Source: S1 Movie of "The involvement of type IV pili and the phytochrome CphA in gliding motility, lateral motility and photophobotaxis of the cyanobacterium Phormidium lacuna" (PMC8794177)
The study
The authors disrupt type IV pilus genes and the phytochrome gene cphA by inserting a kanamycin resistance cassette, and compare mutants with wild type for behaviour on agar, in liquid and in response to light.

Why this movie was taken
It is the wild-type reference on agar. Before filming, the liquid culture was treated with an Ultraturrax rotating knife, which separates neighbouring filaments and cuts long ones into shorter pieces, and the filaments were then put on an agar surface. It is a single-panel, transmitted white-light time lapse through a 10x objective; there is no fluorescent marker, and the dark or green lines are filaments. The white microscope light (about 250 µmol m-2 s-1) reaches the sample from below throughout. The caption gives one image per minute; many movie frames are repeats. A date and clock (CEST) are printed at bottom right, from 28 May 2019, 15:16, to the following day (last stamp small, apparently 13:59). No scale bar is seen.

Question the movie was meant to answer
Do wild-type filaments move on agar, in what manner, and does their arrangement or number in the lit field change over time?

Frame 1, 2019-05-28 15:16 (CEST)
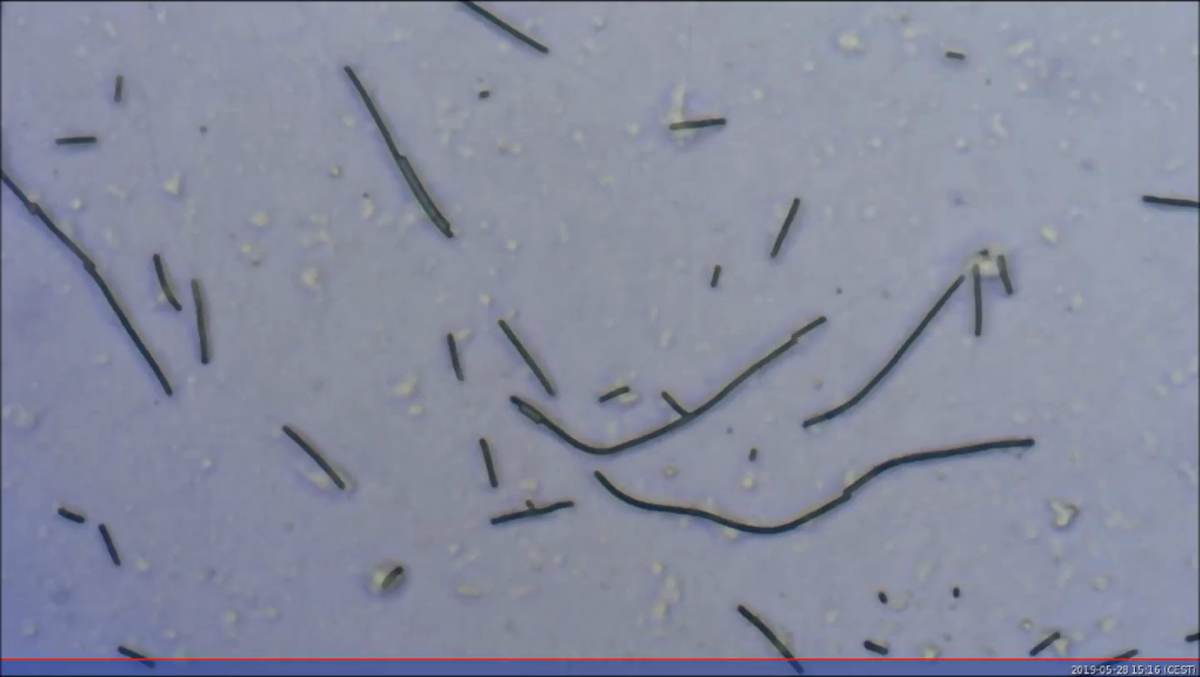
Each dark line is a trichome of Phormidium lacuna, a single row of photosynthetic cells joined end to end, visible without a label because chlorophyll and phycobilins absorb the transmitted light. The cells have no flagella. In related cyanobacteria, type IV pili driven by extension and retraction ATPases (PilB, PilT) pull cells over surfaces, often with secreted slime, and a filament moves along its long axis only if its cells agree on direction. Whether pili do this job here is what the mutants test; this wild type sets the reference. The lamp below feeds photosynthesis and is also a possible cue, since filaments that reverse or slow on sensing light could gather in the lit field or leave it.

At this moment the population is sparse and dispersed, as expected after the rotating knife: stubs of perhaps a few cells lie among rods and a few long, smoothly bent trichomes, so cutting was uneven. Separation is also incomplete, because several long lines step sideways where two trichomes probably overlap flank to flank, with a paler strip between their edges. The filaments share no common orientation and form no bundles. One frame cannot show which are moving, so this is the starting arrangement for judging gliding and accumulation.

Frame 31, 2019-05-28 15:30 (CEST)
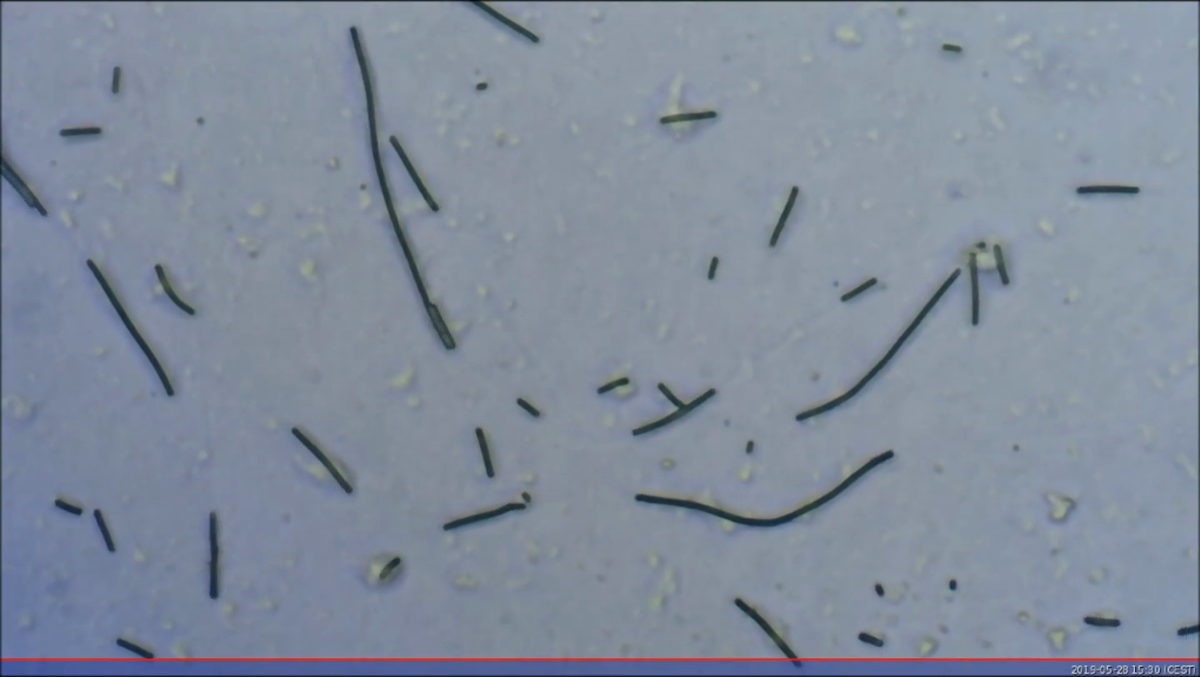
Wild-type trichomes glide on agar, each along its own axis, but only some of them. The long bowed trichome slid end-first by slightly more than its own length in 14 minutes, its body following the bend its leading end had passed; its length hardly changed, so this is transport, not growth. It left behind stubs from both ends, while a rod touched its flank and slid the opposite way along it, stopping on the path it had vacated. Flank contact therefore neither locks filaments together nor forces a shared direction; probably each pulls on agar or neighbour with its own pili, perhaps guided by slime.

The stepped lines came apart at their steps, confirming that they were overlapping trichomes. Several partners left the field while others stayed. Many stubs, and one long trichome ending at debris, barely moved, so length alone does not decide motility; adhesion or knife damage may. The lit field shows no accumulation yet.

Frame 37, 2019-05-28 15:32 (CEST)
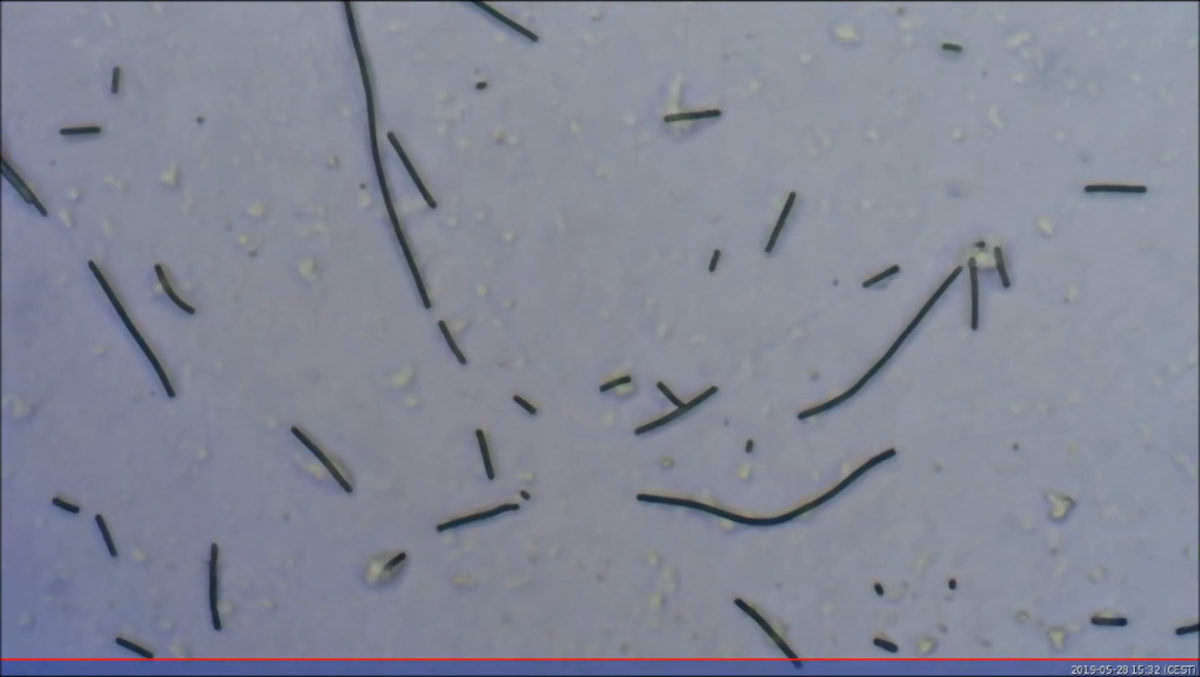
Two wild-type filaments at a step separate by active sliding in opposite directions. The long, gently curved trichome, the same one that had already glided more than its own length, keeps sliding end-first out of the field, its trailing end advancing about a seventh of its visible length in two minutes. It uncovered the stub lying flank to flank with its tail, which shifted roughly a third of its own length the other way. The earlier overlap argues against breakage. The stub may pull itself along the agar, or be pushed back as the larger trichome pulls against it; this interval cannot separate the two.

A neighbour is not required, though: an isolated short rod near the lower left edge slid along its axis by over a third of its length, and a stub at the lower edge by about half, so traction on agar is enough. Most other filaments barely shifted, including a second bowed trichome that had crept forward by about a sixth of its length before 15:30. Its gliding is therefore intermittent, and "barely moved" need not mean damaged. Accumulation is still absent.

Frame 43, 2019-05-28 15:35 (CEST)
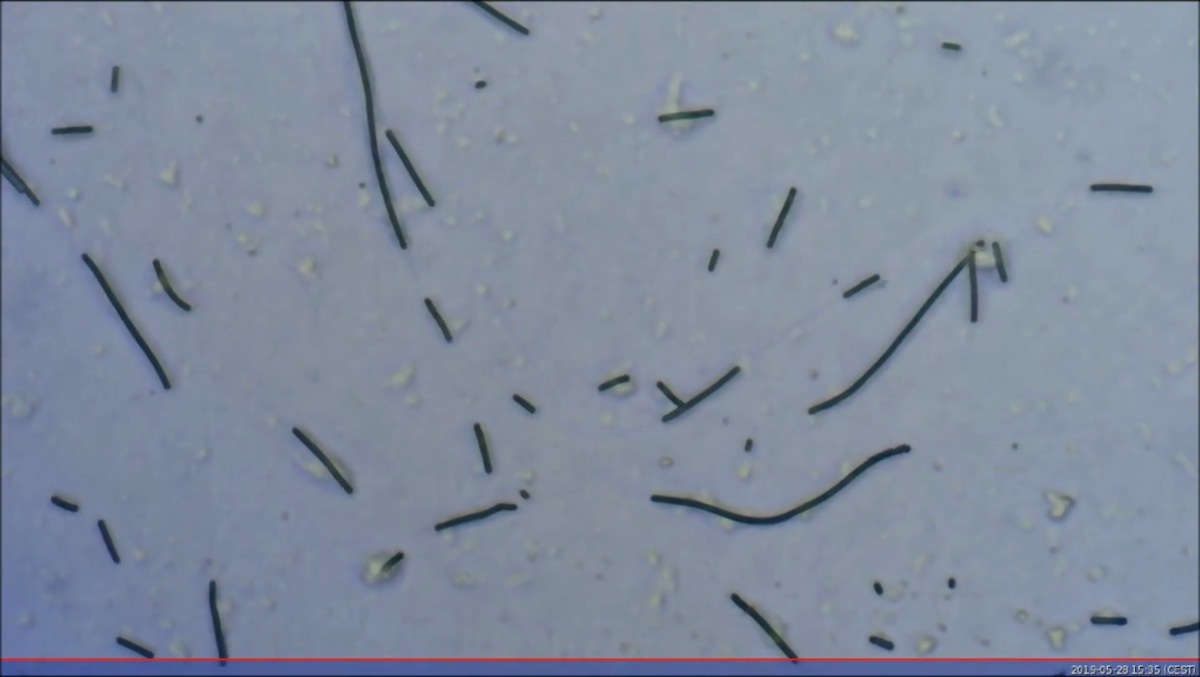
Individual trichomes can reverse on agar without a collision. The stub that slid away from the departing long trichome now runs the other way, by more than half its own length, behind that trichome's retreating tail. Because the gap between them widened, direct pushing cannot explain this move, so the stub probably pulls itself, perhaps along slime the larger filament left; a slime tether remains possible. In related cyanobacteria, reversal means that cells along the trichome switch together the pole at which their pili are active. The long trichome kept its direction and a similar pace, about a fifth of its visible length in three minutes.

A rod slid a third of its length past the stub touching its flank, and the stub did not move, so contact there gives little grip. Another short rod glided toward it along nearly the same line. The bowed trichome advanced about 5%, so it is slow or intermittent rather than stopped, and the long one at the debris crept forward. Most others stayed still, with no accumulation yet.

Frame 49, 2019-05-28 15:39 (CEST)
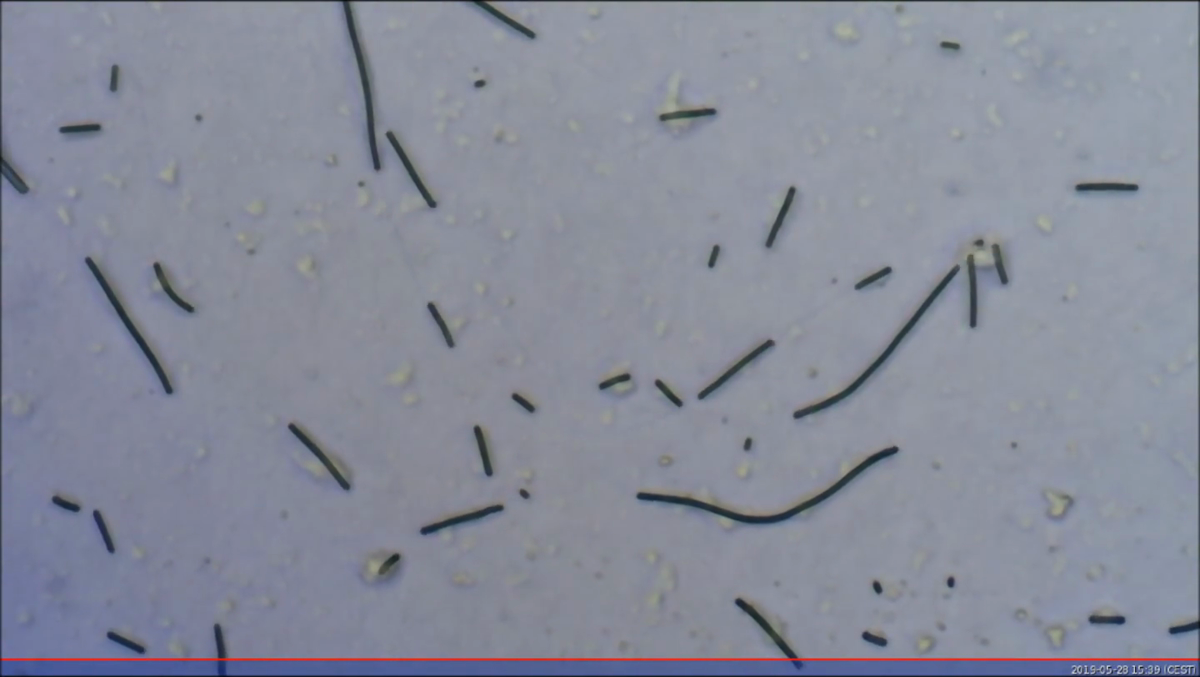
A short trichome can shuttle, its cells switching direction together every few minutes. The stub behind the departing long trichome ran back by about half its length by 15:37, then returned almost to its start by 15:39. Moving away from a trichome that kept retreating weakens the slime-tether idea and favours self-propulsion. The long trichome never reversed, withdrawing about a third of its visible length in four minutes. Faint lines along the gliding paths, including between these two, are probably slime tracks.

The rod at the flanking stub slid half its length and cleared it without dragging it. The short rod ahead, which had approached it, reversed along the same line before contact, so collision was not the trigger. Two long trichomes reversed as well: the one at the debris pulled its end back, so any adhesion there was weak, and the bowed one lost the 5% it had gained. Several rods shuttled in different directions at other times. This disagreement gives no sign of a shared directional cue, and the lit field still shows no accumulation.

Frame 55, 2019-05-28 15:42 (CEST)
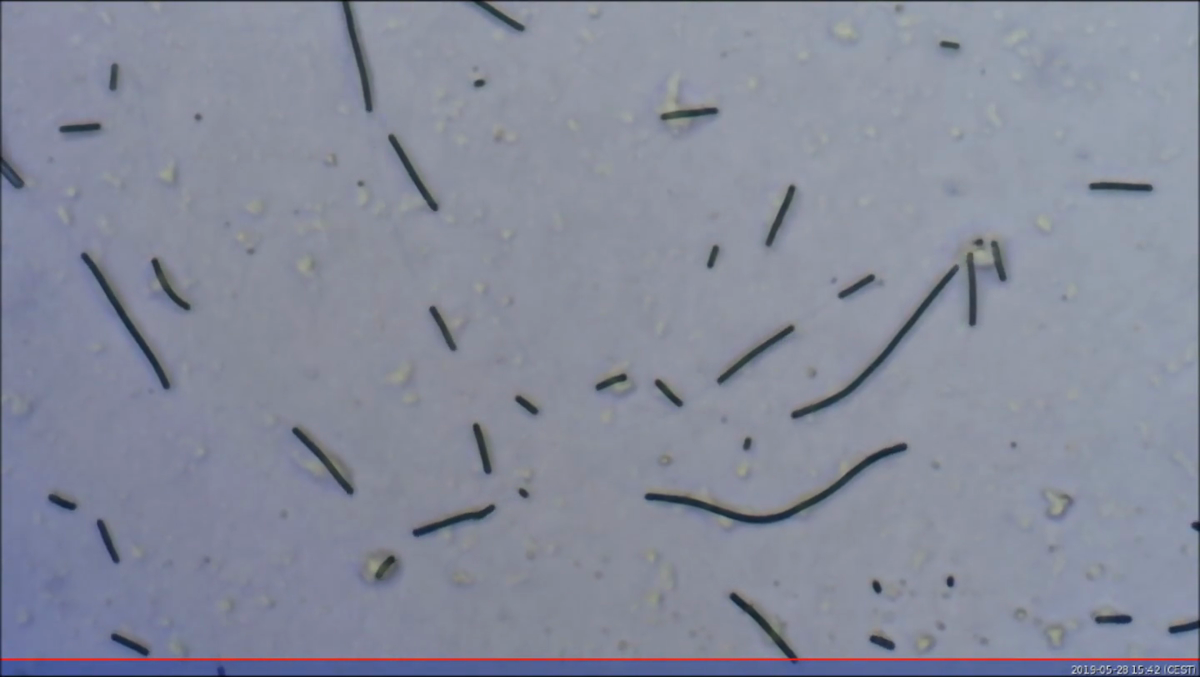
The cells of the isolated short rod have switched direction again, so it now shuttles as the stub did earlier. After backing away before contact, it glided almost half its length back toward the longer rod, which kept coming by about a quarter of its own. The gap closed by roughly 40%, still along one line. If reversal were an avoidance response to the other rod, this return would be unexpected; spontaneous switching of the active pole, perhaps on a shared slime track, fits better.

The stub behind the departing long trichome paused, while that trichome withdrew another third of its visible length. Their motors are evidently uncoupled, and persistence of direction differs widely between filaments. The trichome freed from the debris also stalled, so release from an obstacle does not ensure gliding. The bowed trichome, which had slipped back by 15:39, turned forward again by about 3%.

One rod has almost slid out of the field at the lower edge, and a filament tip appeared at another edge, so traffic runs both ways without visible accumulation.

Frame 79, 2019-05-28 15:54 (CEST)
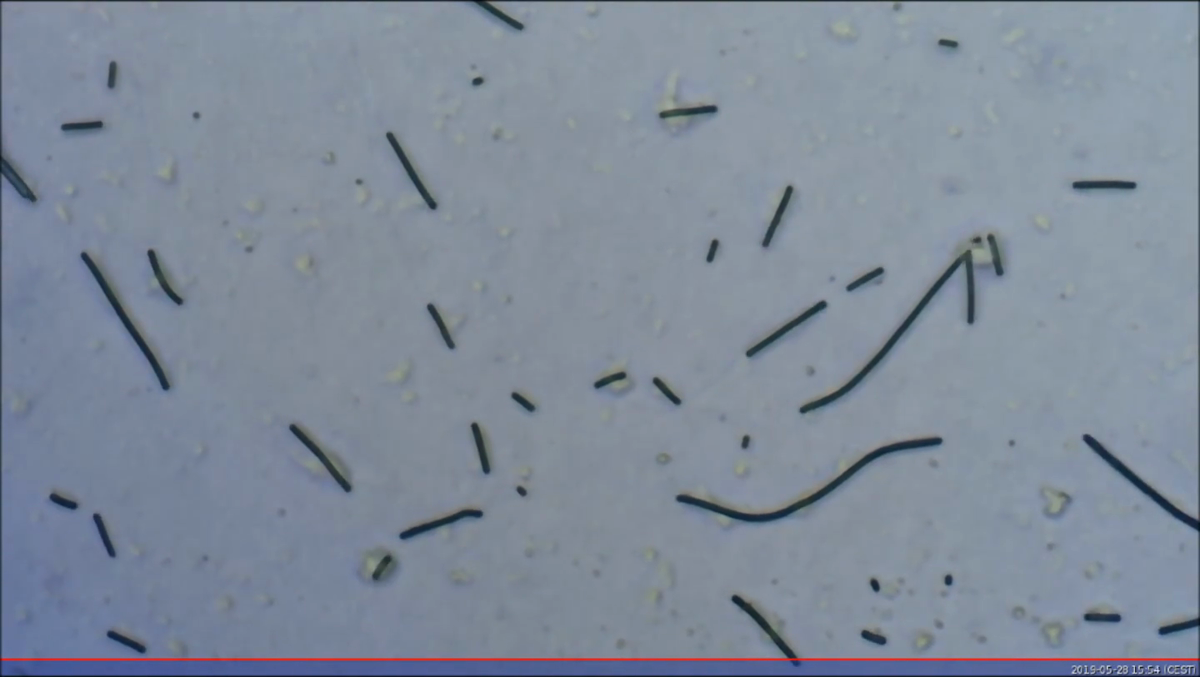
Long trichomes also shuttle repeatedly, so switching direction is not peculiar to short pieces. The bowed trichome glided forward by about 14% of its length until 15:49, slipped back about 6% by 15:51, then advanced again. A long newcomer entering from the right did the same. Neither struck another filament, so their cells probably switch active poles spontaneously and together along the whole trichome.

The trichome freed from the debris was turning rather than stalled at 15:42: it ran back to the debris, withdrew slightly and returned, now touching the rod there. The short and longer rods on their shared line twice drew closer without meeting; the longer one ended about 40% of its length ahead.

The departing trichome, still unreversed, left by 15:49. The rod almost lost at the lower edge re-entered, then left again, so exits are not final. With one long trichome gone and one arrived, there is exchange but no accumulation.

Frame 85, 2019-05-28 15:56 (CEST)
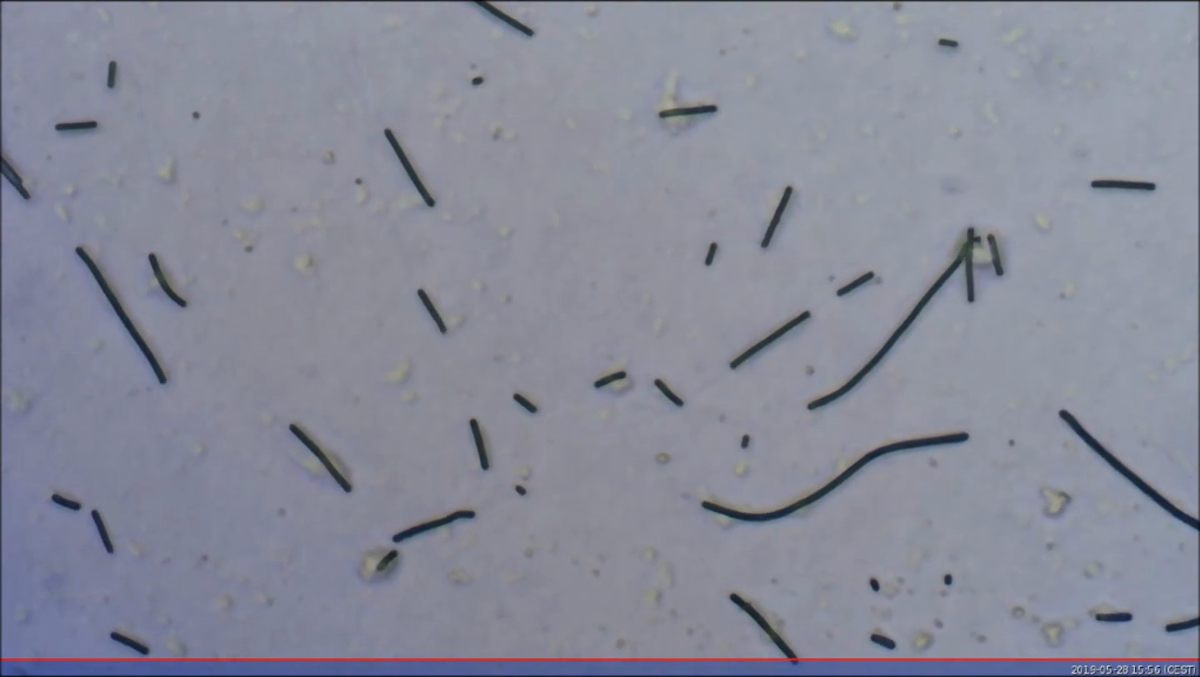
Filaments in contact keep gliding independently. The rod touching the tip of the long trichome at the debris slid lengthwise past it by nearly a third of its own length. The trichome crept only about 4% toward the debris and kept its curve. The rod therefore neither dragged nor bent it, so their grip on each other is probably weaker than traction on agar.

On their shared line, the longer rod has reversed and backed off by about a fifth of its length. The short rod now follows, by over a quarter of its own, yet the gap widens. As the two never touched, spontaneous switching still fits better than collision; a guiding slime track remains possible.

The bowed trichome advanced about 9%, while the newcomer extended farther into the field and a rod near that same edge slid outward by a third of its length. Many others stayed put, so directions remain uncoordinated and the lit field shows no accumulation.

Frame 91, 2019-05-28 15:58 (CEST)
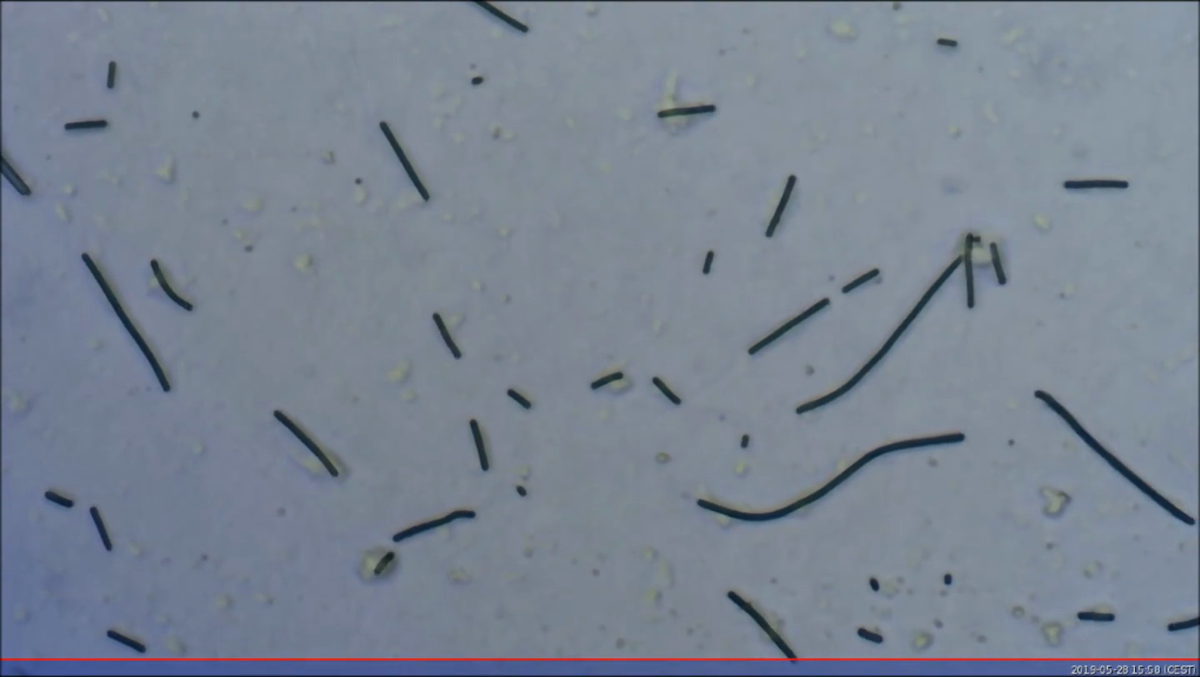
The motors of the two rods on the shared line have switched again, with the pair moving together this time. The longer rod, which was backing off, advanced by about a quarter of its length; the short rod, which was following, now retreats by about 15%. The gap narrowed by about half without contact. Two reversals within two minutes could be chance, or a weak influence through shared slime. Nearly half of the filaments that can be followed reversed in the same interval, but that is the usual fraction, and the others kept their direction, so nothing points to a field-wide light signal.

The long trichome at the debris was among those that reversed, drawing about 5% of its length away from the rod it had touched. That rod barely followed, which again suggests poor grip between filaments. The bowed trichome paused.

The newcomer advanced by about 15% of its length, bringing its tail into the field. Two rods near the same edge, one of which had been sliding outward, slid by roughly half their lengths in the other direction, while another there stayed still. This is local traffic, not yet accumulation.

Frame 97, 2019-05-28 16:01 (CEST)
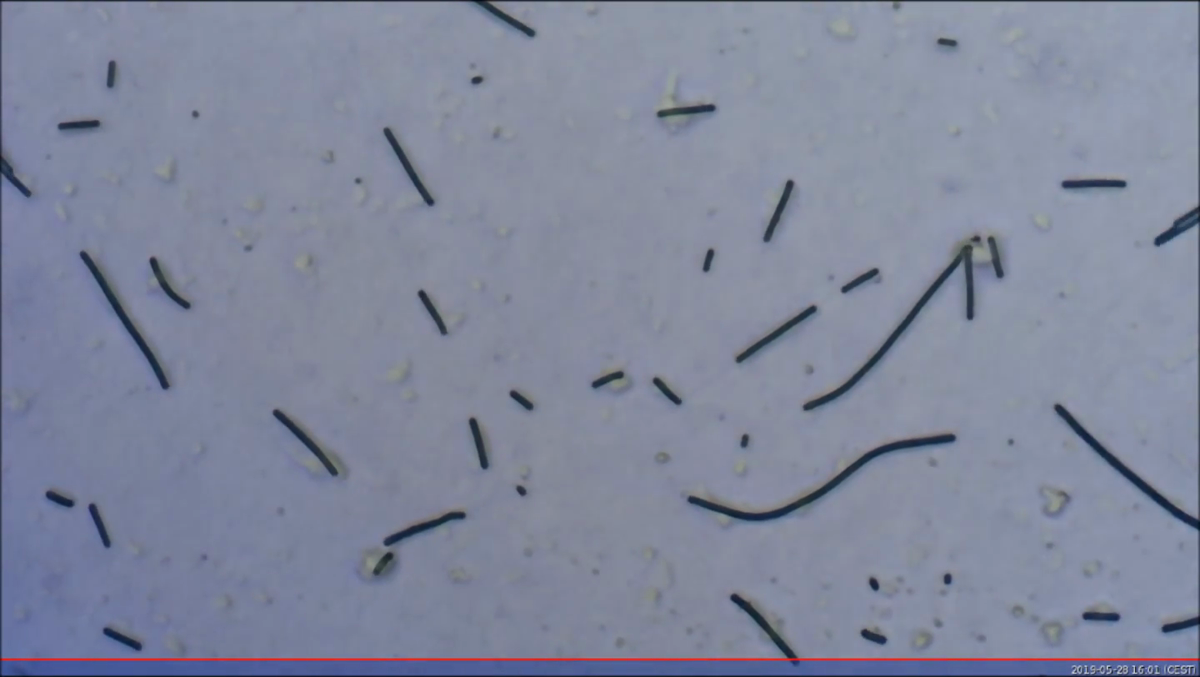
Reversal in these trichomes is individual rather than shared. The long newcomer, which had just brought its tail into the field, switched direction and backed out by about 11% of its length. At the same edge, two trichomes glided in lying flank to flank, their tips offset. Opposite moves in the same light argue against a common directional cue. The offset suggests the pair is loosely associated, perhaps by slime, though only their ends are visible.

On the shared line, the longer rod reversed and withdrew by nearly a fifth of its length while the short rod stayed put, roughly doubling the gap. The two rods' joint switch seen last time was therefore probably chance.

The trichome at the debris turned back toward it by about 3%, as the rod there slid about 15% of its length the other way until their ends met in a V. Neither bent visibly. Most others held still or crept, so one departure beginning and two arrivals are still exchange, not accumulation.

